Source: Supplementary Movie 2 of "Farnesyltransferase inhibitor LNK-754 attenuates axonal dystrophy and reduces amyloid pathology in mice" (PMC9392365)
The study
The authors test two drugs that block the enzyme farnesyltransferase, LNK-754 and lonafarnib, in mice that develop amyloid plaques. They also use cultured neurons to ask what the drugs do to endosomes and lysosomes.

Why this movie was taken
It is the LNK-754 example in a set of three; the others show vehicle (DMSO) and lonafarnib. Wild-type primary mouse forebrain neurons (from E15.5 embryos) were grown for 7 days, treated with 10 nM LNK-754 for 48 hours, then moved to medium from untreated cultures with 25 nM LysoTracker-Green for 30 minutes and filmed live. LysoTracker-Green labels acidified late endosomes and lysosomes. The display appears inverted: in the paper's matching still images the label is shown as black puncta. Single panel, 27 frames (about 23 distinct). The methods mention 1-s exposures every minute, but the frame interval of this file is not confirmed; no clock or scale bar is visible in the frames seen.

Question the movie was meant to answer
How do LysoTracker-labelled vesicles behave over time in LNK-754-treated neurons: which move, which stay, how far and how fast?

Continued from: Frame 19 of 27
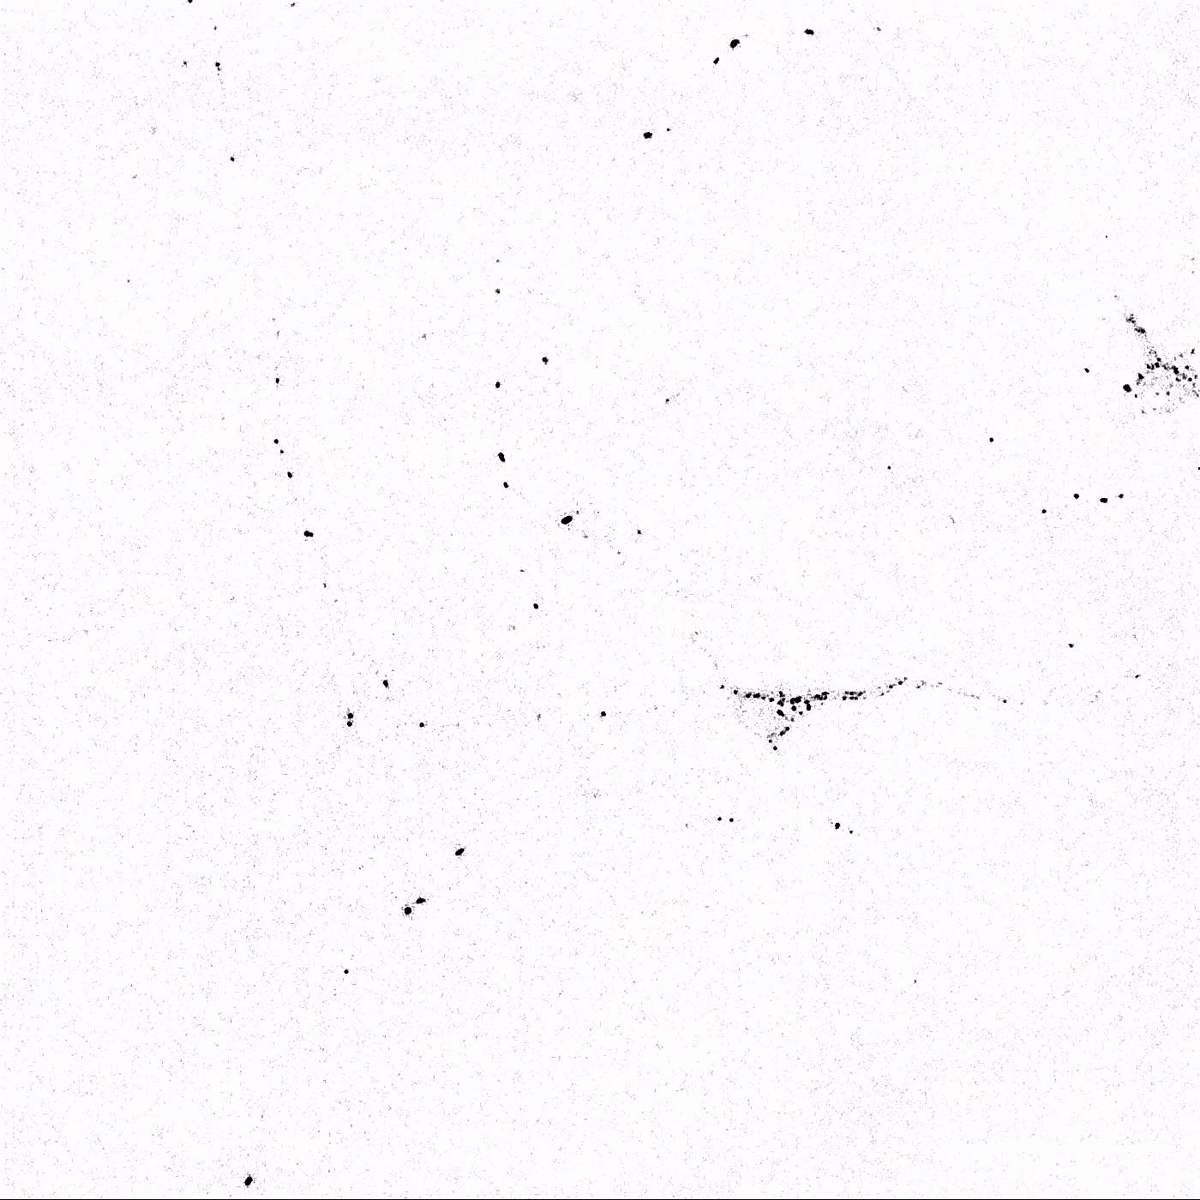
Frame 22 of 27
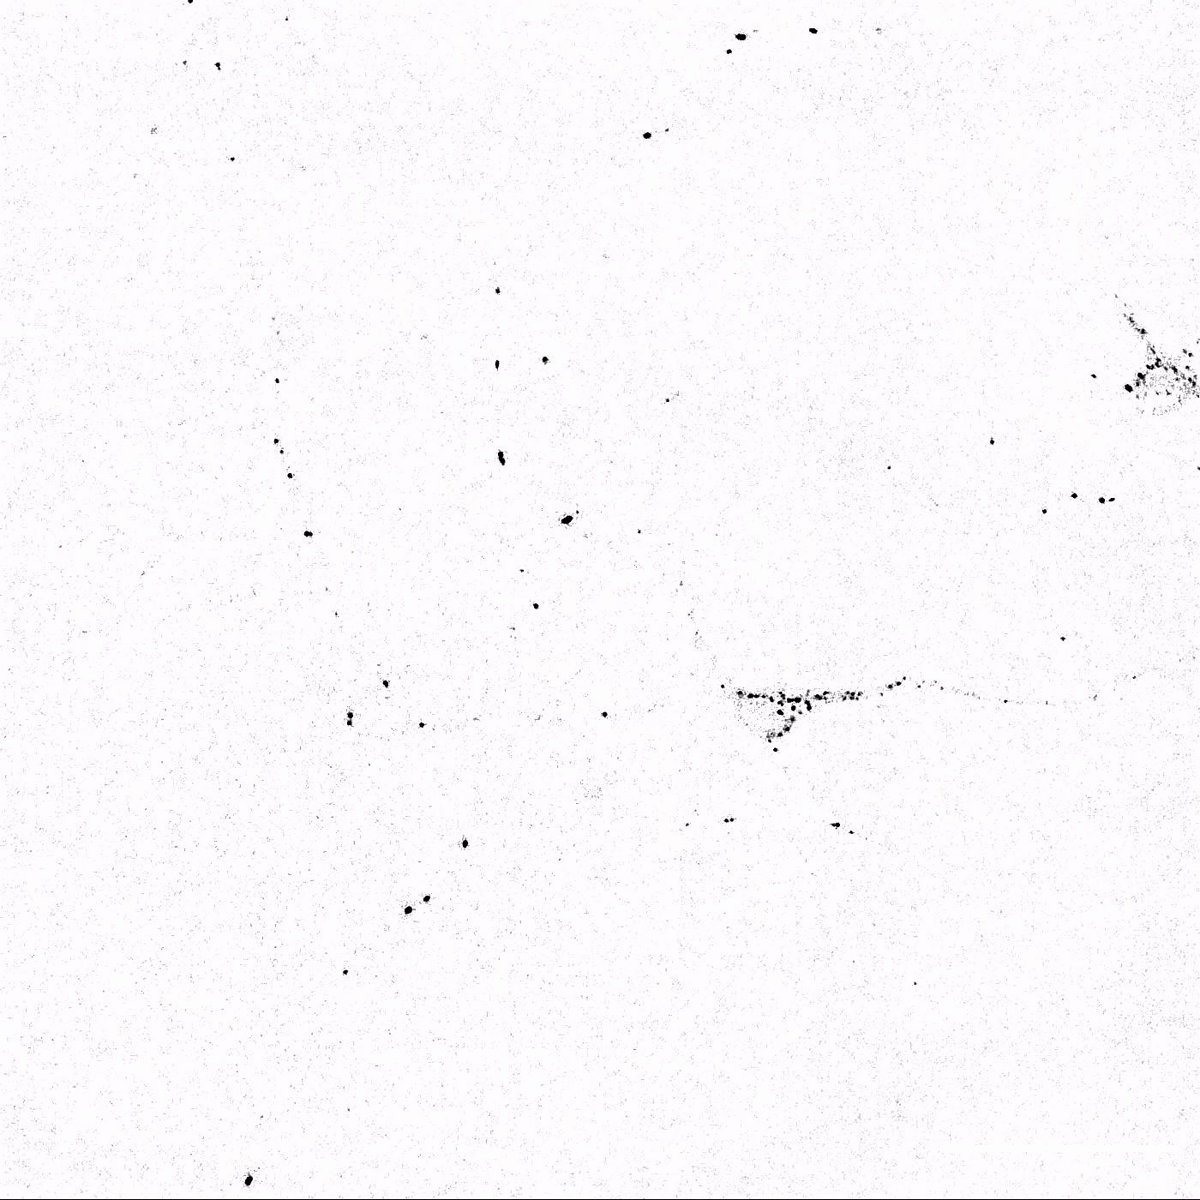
In the file left of the central cell, the neuron restarts two vesicles after a spell of creeping. Both barely move at first, then speed up and run the same way, stretching along the neurite. The rear one catches a parked vesicle, which already shows a small tail on that side, and ends against it as a single two-lobed outline. This could be contact, overlap or early fusion; the passing event in the lower file shows that abutting need not end in merging, while the far-left pair remains joined. In the lower file, the vesicle farther ahead moves early and then stops while these two accelerate, so motor activity is probably set locally rather than cell-wide.

The vesicle that slipped past its large neighbour takes one more short step and then parks just beyond it. The two stay apart, weakening the case for tethering. Below the right-hand cell, the rearmost mover nearly touches the slowed one. Below the central cell, one of two close puncta closes on its partner, and at the top the trailing companion still gains. The vesicle beside the right-hand cell continues its approach. Large somatic vesicles hold their layout, while fine, dim LysoTracker signal around them has built up since the early frames, probably from continued dye uptake.

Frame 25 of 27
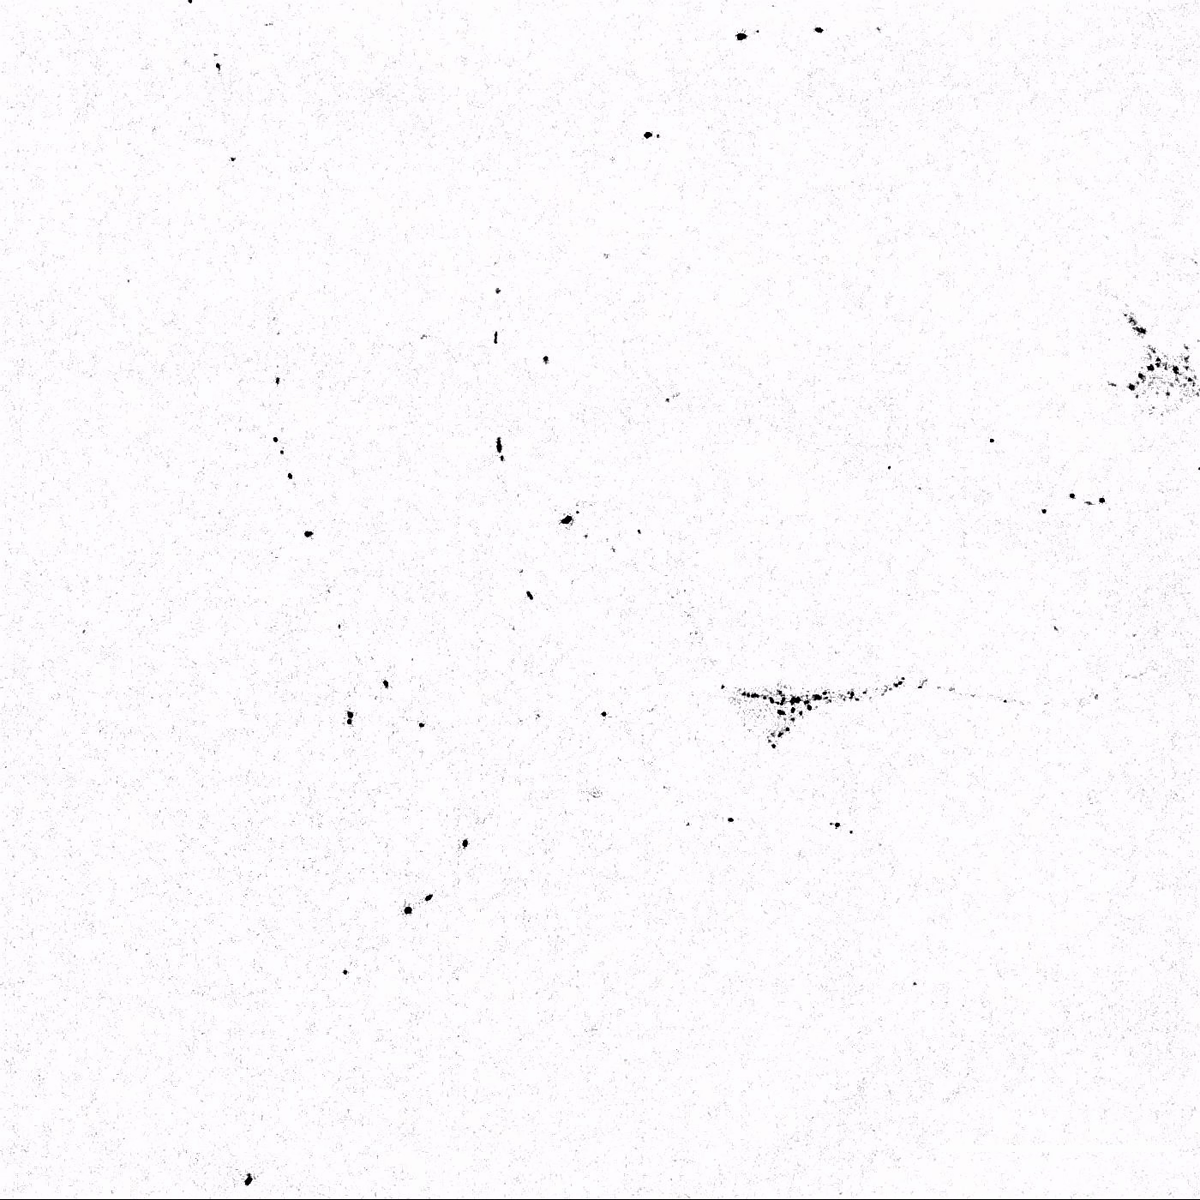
The neurons are again routing a vesicle past a stalled one. Below the right-hand cell, the rearmost mover merges with the outline of the slowed vesicle, then emerges on the far side as a small stretched body while the other stays put. A stalled vesicle therefore need not block its neurite, probably because parallel microtubules or free lanes let cargoes pass. At the top, the small companion reaches the large vesicle and disappears into its outline; the faint punctum beyond was already there before contact, so passing, overlap and fusion all remain open. Nearby, the long-parked large vesicle is now creeping along.

In the file left of the central cell, the two-lobed outline stretches and moves off, leaving a small punctum where the parked vesicle's tail lay. The departing body is larger than the parked vesicle was alone, so it probably carries or overlaps the newcomer and unmasks a punctum already there, though fission is possible. The vesicle ahead speeds up, while the one behind hardly moves at first, then elongates as it starts the same way.

Below the central cell, the closing pair has become one punctum, so overlap or fusion is open. The vesicle beside the right-hand cell nearly reaches its somatic cluster.

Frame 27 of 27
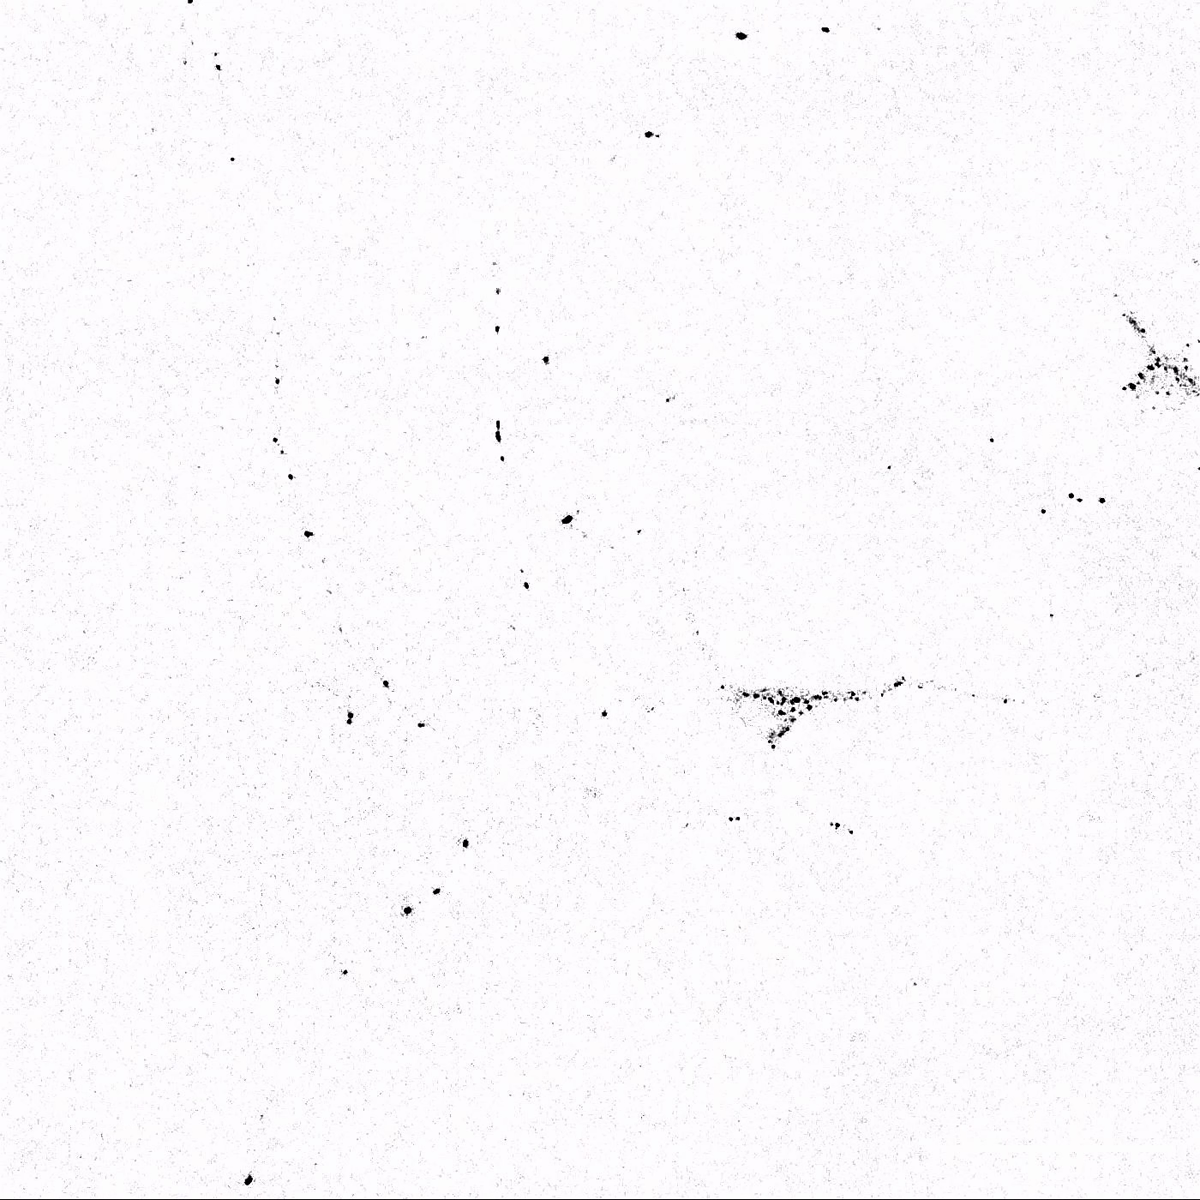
The neurons keep individual vesicles running to the end, and one of them appears to complete its journey home. The vesicle beside the right-hand cell comes up against a large vesicle at the edge of the somatic cluster, strengthening the case for dynein-driven retrieval, although its neurite remains unlabelled and in a dendrite, where microtubule polarity is mixed (PMC10035078), direction would not identify the motor.

Below the central cell, the merged punctum elongates and resolves into two, one at the parked site and one beyond it on the far side. Passing fits best, with fission after brief contact possible, and lasting fusion is unlikely. The passer below the right-hand cell rounds up as it nears the next, stationary vesicle. In the file left of the central cell, three vesicles advance the same way while small puncta hold position. The largest becomes two-lobed, with the smaller lobe ahead, as expected if the vesicle that caught it is now pulling through, though splitting would look the same. At the top, the companion has not reappeared, so overlap or fusion there is unresolved, and the nearby large vesicle moves on.

Acidic vesicles therefore still travel in runs and pauses after LNK-754. Whether the drug changed their distances or speeds requires calibration and comparison with vehicle-treated neurons.

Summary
LysoTracker marks acidified late endosomes and lysosomes. These neurons hold most of them in two probable cell bodies and their proximal processes, and string the rest along presumed thin neurites. Microtubule motors, unlabelled here, probably move the outlying vesicles. Times are frame numbers only, as the interval is unconfirmed.

From frame 4, the neurons move vesicles one by one past parked neighbours, mostly in one direction within each file. In frames 4–10 the leader in the file left of the central cell runs fast, then slows. At the top, one large vesicle runs out of the field by about frame 17. By frame 16 a mover in the lower file reaches a large stationary vesicle, and by 19 it has passed. Below the right-hand cell, two vesicles progressively slow while the one behind overtakes the nearer by frame 25. By frame 27 the vesicle beside that cell reaches the somatic cluster, consistent with dynein-driven retrieval. Larger somatic vesicles broadly keep their layout, while fine, dim somatic signal builds up; it also rises with vehicle, so continued dye uptake is likelier than a drug effect.

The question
Partly. More than a dozen vesicles in neurites clearly move between frames 4 and 27, while many neighbours and most somatic vesicles hold position. The longest journeys span about 9–13% of the field's width: two vesicles in the left-central file, the lower-file mover, the rearmost mover below the right-hand cell, the vesicle beside that cell, and a faint one curving between the two cells. Movement is usually sustained in one direction, with pauses and changes of pace; clear reversals are not seen. Relative speeds can be ranked, but true distances and speeds need a scale and interval; a blank strip resembling a scale bar, about 19% of the field wide, carries no length. Motor direction is mostly unresolved. The vehicle movie also shows runs, pauses, stretching and apparent passing, so these behaviours are not specific to LNK-754; one movie per condition, with different cell density, cannot show a change in rate.

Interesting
1. Departing vesicles repeatedly leave small acidic puncta behind. In the left-central file the first of these was parked there before the mover arrived, and the one exposed at frame 25 already showed as a tail before contact, so unmasking explains these better than shedding. In the lower file and at the top, no separate punctum was visible beforehand, so fission remains possible. Fast super-resolution imaging with LAMP1 and a loaded dextran would distinguish these.

2. Moving vesicles stretch in proportion to the distance they travel per frame (correlation about 0.8 across eight movers) and round up when they pause. Exposure filling most of the frame interval reproduces this as blur; a 1-s exposure once a minute would not under steady motion. If exposures were 1 s, frames were probably only 1–2 s apart. Real stretching by motors could add to it. Checking timestamps and repeating with millisecond exposures would decide it.

3. Meeting has more than one outcome. Movers pass parked vesicles in the lower file, below the right-hand cell and probably below the central cell, yet the far-left pair shares one outline from frame 15 to the end and the top pair from 25. These could be docking, overlap or fusion. Size does not simply set mobility either: the large lower-file vesicle stays put, while one at the top moves until about frame 21 and its neighbour, parked until about 19, then starts. Docking is therefore probably local and reversible. Imaging microtubules, motor adaptors and a content-mixing dye together could test both.

